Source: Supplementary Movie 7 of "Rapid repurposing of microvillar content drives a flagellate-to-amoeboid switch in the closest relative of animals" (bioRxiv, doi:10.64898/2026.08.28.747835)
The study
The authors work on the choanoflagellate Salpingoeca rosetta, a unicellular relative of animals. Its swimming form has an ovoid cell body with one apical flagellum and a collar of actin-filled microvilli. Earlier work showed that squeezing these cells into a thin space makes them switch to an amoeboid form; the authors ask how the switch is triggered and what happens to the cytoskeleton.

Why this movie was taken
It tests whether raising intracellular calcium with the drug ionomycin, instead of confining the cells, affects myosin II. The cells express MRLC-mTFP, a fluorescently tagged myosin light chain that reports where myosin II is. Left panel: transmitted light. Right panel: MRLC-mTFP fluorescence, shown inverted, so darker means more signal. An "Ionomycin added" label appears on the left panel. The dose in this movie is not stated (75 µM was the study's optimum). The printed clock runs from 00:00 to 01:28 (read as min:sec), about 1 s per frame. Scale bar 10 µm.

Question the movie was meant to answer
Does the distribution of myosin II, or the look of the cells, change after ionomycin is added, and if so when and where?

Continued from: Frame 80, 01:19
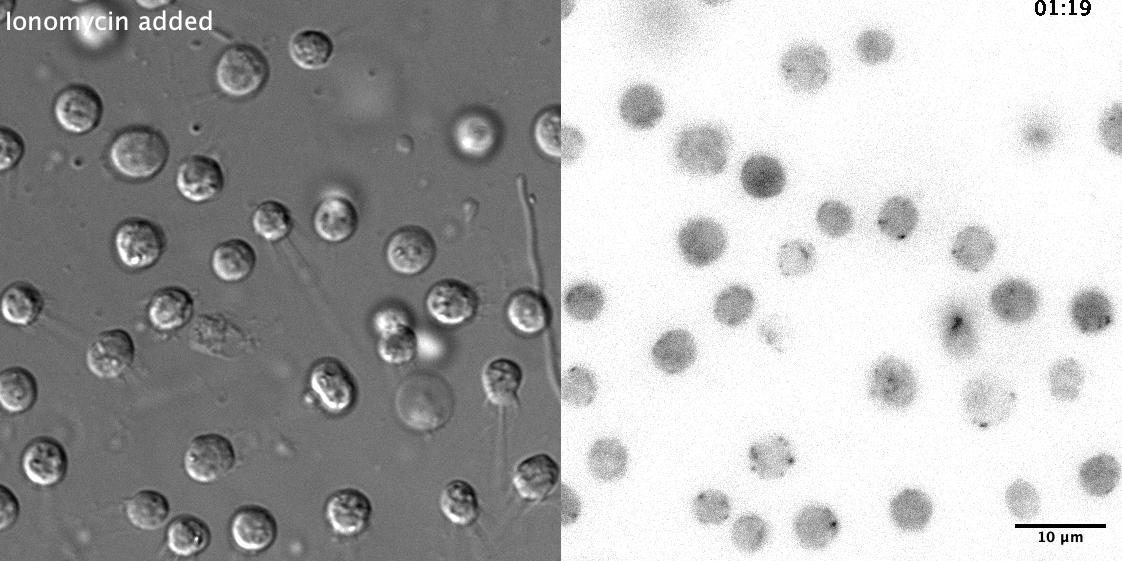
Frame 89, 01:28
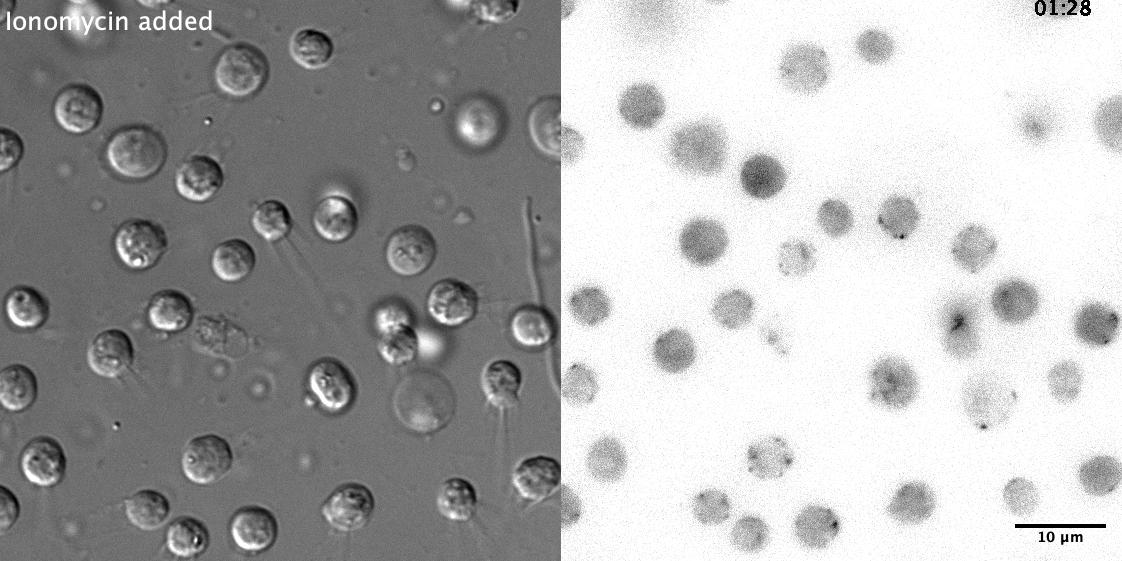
The cells are still going through the response one by one more than a minute after treatment. A collared cell at the edge of the group becomes tapered and angular around 01:20–01:23, then smooths to a sphere by about 01:24–01:25. A second cell turns angular at about 01:20–01:22 and rounds again by 01:25. A third stays round until 01:27 and is pointed in the last frame. This order again fits a brief cortical deformation followed by rounding, with cells probably differing in when calcium crosses a threshold.

MRLC-mTFP follows these outlines while they deform, and edge spots become clearer in the first two cells after they round, as in cells that responded earlier. Many older foci are still present: one early responder carries a ring of about half a dozen, another has several linked by faint strands, and the formerly fringed cell keeps its bar. These are therefore lasting assemblies, and most are in cells that have not visibly leaked. The swollen cell stays pale with a strong edge focus, and the ruptured ghost does not recover.

By the end, myosin II has condensed into discrete peripheral foci and a few bars in over a third of the cells, without a continuous cortical rim. Many collars are shortened or lost, although some remain straight, and no cell visibly crawls. Without an untreated control, handling effects cannot be excluded.

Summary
At rest, *S. rosetta* flagellates keep a smooth ovoid body and a collar of actin-supported microvilli, and their MRLC-mTFP is mostly diffuse, so probably cytosolic, apart from five or six foci in the field (00:00–00:10). Ionomycin, labelled as added at 00:11, should let calcium into the cytosol, where it could activate cortical myosin II, weaken membrane-cortex attachment or promote actin severing. This movie does not report calcium itself.

Apart from brief myosin accumulations at two collars (00:11–00:22), the cells show no clear response until 00:19–00:24, when several roughen and form bleb-like lobes. Many then smooth and round up by 00:31–00:35, and others repeat this sequence asynchronously until 01:28. Myosin II condenses into discrete peripheral foci, and a few bars, as individual cells round (about 00:30, 00:40 and 00:50), and most of these assemblies last to the end. Collars fail unevenly: many shorten, curl or bead while some stay straight. Damage also appears: one cell ruptures at 00:54–00:57, and another swells steadily from about 00:46. No cell visibly crawls.

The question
Yes, both change. Lobing begins about 8–13 s after the label (00:19–00:24), followed by rounding (00:35) and later rupture or swelling (00:57, 01:28). Myosin II redistributes from a mostly diffuse pool into cortex-associated foci and short bars. Lasting foci rise from five or six before the drug to about 11 at 00:35, 16–18 at 00:46–00:57, and over 20 in 13–15 of about 33 cells after 01:19. They appear at different times in different cells, often within seconds of rounding, while overall focus stays steady, so a focal shift cannot explain most of them. Much of the signal stays diffuse, no continuous rim forms, and lobing often starts without visible enrichment. Some foci predate the drug, and focus hid or revealed others at 00:13. Without a vehicle control, calcium measurement or myosin inhibition, the movie does not show that calcium or myosin causes the shape change.

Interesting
1. Cells lob and round at different times, from about 00:24 to 01:28, despite sharing one medium. Calcium may cross a threshold cell by cell, or drug access may differ. I am confident of the asynchrony, not its cause. Imaging a calcium reporter alongside shape, with and without external calcium, would test this.

2. In several cells MRLC-mTFP is diffuse during lobing and condenses as the body rounds, for example at 00:41 and 00:50. Myosin may assemble on a newly formed actin cortex and pull the lobes in, or it may only mark a contraction already under way. I am fairly confident of the order, less of the cause. Imaging F-actin and MRLC together, with and without a myosin inhibitor, would separate these.

3. The two damaged cells differ. The ruptured cell loses more than half its MRLC-mTFP in about two seconds and keeps patches, whereas the swollen cell pales mainly by dilution, with nearly constant total signal and a growing edge focus. A soluble pool and a bound or aggregated pool probably coexist; my confidence is moderate. FRAP and F-actin co-labelling, with free mTFP as a control, could test this.

